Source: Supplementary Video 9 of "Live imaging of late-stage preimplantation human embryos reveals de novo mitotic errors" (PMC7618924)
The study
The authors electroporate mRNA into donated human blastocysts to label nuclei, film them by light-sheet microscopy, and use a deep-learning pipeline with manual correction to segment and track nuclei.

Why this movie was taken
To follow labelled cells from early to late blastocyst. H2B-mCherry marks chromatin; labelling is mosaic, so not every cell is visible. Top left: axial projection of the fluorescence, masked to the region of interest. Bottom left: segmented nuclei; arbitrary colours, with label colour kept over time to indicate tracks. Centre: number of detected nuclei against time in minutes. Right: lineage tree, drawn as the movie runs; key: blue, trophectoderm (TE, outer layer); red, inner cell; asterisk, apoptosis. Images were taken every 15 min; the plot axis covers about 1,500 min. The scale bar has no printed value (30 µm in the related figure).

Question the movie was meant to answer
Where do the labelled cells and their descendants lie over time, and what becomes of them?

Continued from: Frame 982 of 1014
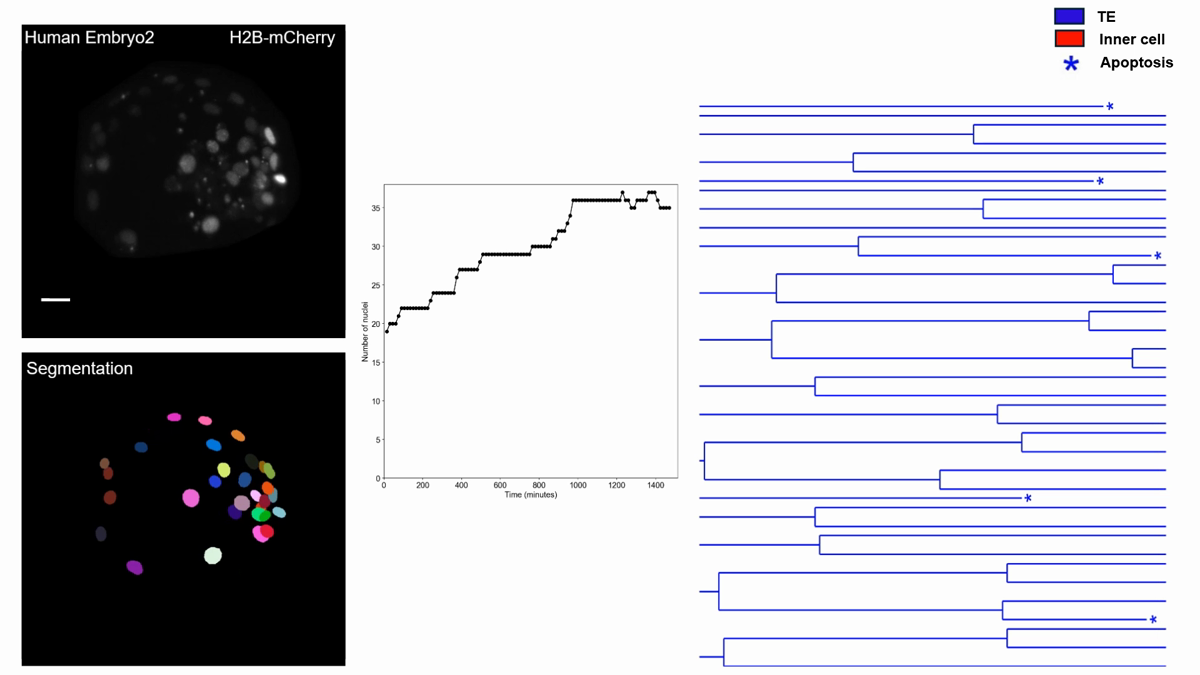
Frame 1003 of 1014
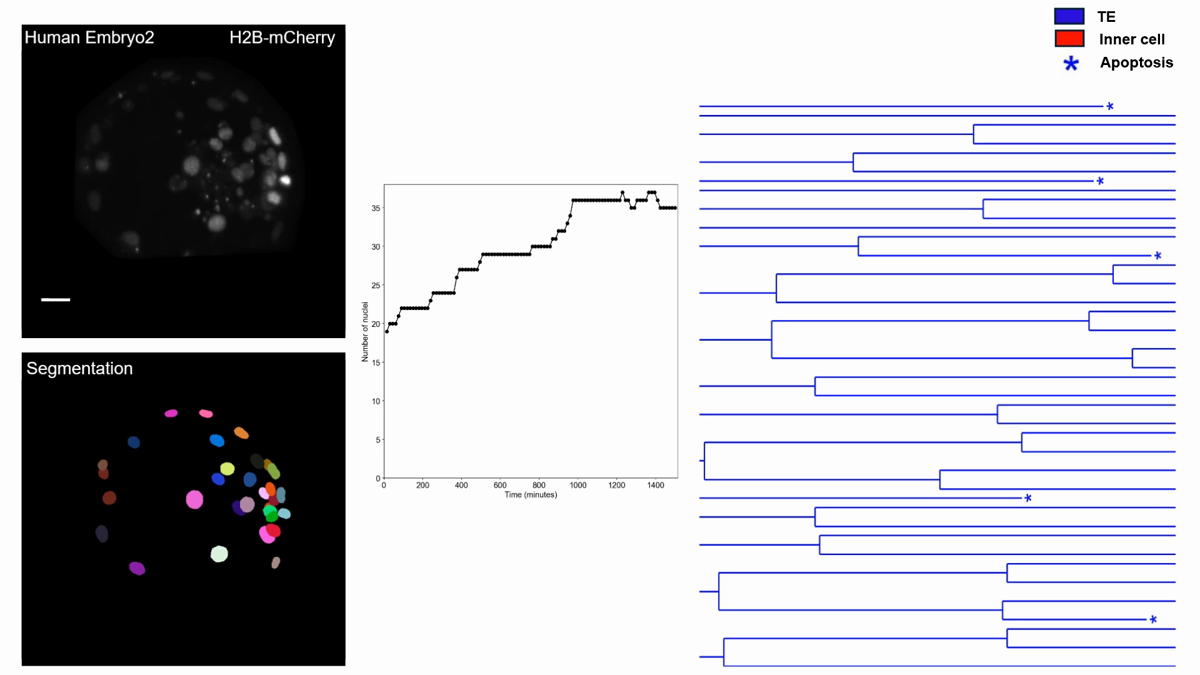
The trophectoderm holds its cell number while blastocoel refilling slows. The ring of nuclei grows only about 4% over some 30 minutes, almost all on the cluster side. Its width is still about a fifth below the value just before the second collapse, so recovery is far from complete after two and a half hours; resistance from the wall or a small leak could be slowing it.

The count stays at 35 to about 1,500 minutes with no new fork or death. A nucleus that reappears at the cluster's lower end was therefore hidden. The label tied to the fifth death does not return, so that match still stands. The compact, very bright nucleus left at the outer edge by the second collapse is still there and still counted, so its cell has not been lost.

By the tree, the 19 starting cells have now made 21 divisions and five deaths, and every branch is scored TE. Three deaths are among the six starting cells that never divided, but only two among 34 descendants of dividing cells, suggesting, though on small numbers and with some uncertain tracks, that non-dividing cells were less healthy. No internalisation is recorded; unlabelled inner cells remain untested.

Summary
This blastocyst's trophectoderm is a pressurised epithelium: ion-driven water influx probably inflates the blastocoel while tight junctions hold the fluid in. H2B-mCherry follows a labelled subset of its nuclei. The blastocyst grows in a sawtooth: slow widening of 1 to 2% per 15 minutes, cut by sudden losses. Three are contractions of about 9% in length along both axes (near 255, 360 and 645 to 660 minutes), and two are collapses near 945 and 1,350 minutes, each within about one imaging interval and followed by hours of refilling. From the start to about 510 minutes the nuclei rise from 19 to 29 through single divisions in different lineages. After a quiet spell of about four hours, second divisions begin near 765 minutes, and a burst brings the count to 36 by about 975 minutes. Division continues, but five deaths are marked between about 1,020 and 1,425 minutes, so the count hovers between 35 and 37. The movie ends near 1,500 minutes with 35 labelled nuclei and the wall still about a fifth short of its width before the second collapse. Leaks and wall recoil are the likely cause of the collapses, but neither was seen directly.

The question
Labelled cells and their descendants stay in the trophectoderm: every branch is scored TE, and none turns into an inner cell (frame 1003). The same scoring does record an inner cell in the companion movie of embryo 1. By the tree, 13 of the 19 starting cells divide, eight of their daughters divide again, and five labelled cells die (frames 508, 709, 892 and 1003 show the tree growing). The movie answers partly. TE position rests on the authors' 3D scoring, since many nuclei project over the interior. Some tracks look doubtful: a clear mitosis at 330 to 345 minutes appears in the tree only at 390, probably on a neighbour, and the fork at 945 shows no mitosis. Deaths rest on their asterisks; no breakdown was clearly seen, and in at least three cases dim H2B-mCherry stays in place after the track ends. Labelling is mosaic, so unlabelled inner cells, and fates after the movie, remain untested.

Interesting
1. Both collapses, and the contractions near 255 and 360 minutes, coincide with visible mitoses. Rounding cells might loosen the junctional seal. Confidence is low: the contraction at 645 to 660 minutes falls in the quiet spell with no labelled mitosis, and many divisions bring no shrinkage. Imaging a junction marker and a cavity tracer together with all nuclei labelled, then delaying mitosis, would test this.

2. All five marked deaths follow the first collapse, and three fall among the six cells that never divide. Collapse may stress weak cells, light and electroporation damage may build up, or tracks may be lost as nuclei crowd. The cause is very uncertain. A live caspase reporter, lower light doses and unelectroporated controls, plus induced collapse, would separate these.

3. The eight recorded cycles last roughly 12 to 19 hours, and sisters differ by minutes in one lineage but by two to four hours in others. One of the isolated cells took at least an hour in mitosis across the first collapse, and its dimmer daughter, with specks beside it, is later marked dead. Uneven stretch or chromosome errors could desynchronise cycles. The spread is fairly sure, but the movie's end hides longer cycles. A cell-cycle reporter with longer tracking and local-stretch measurements would test it.

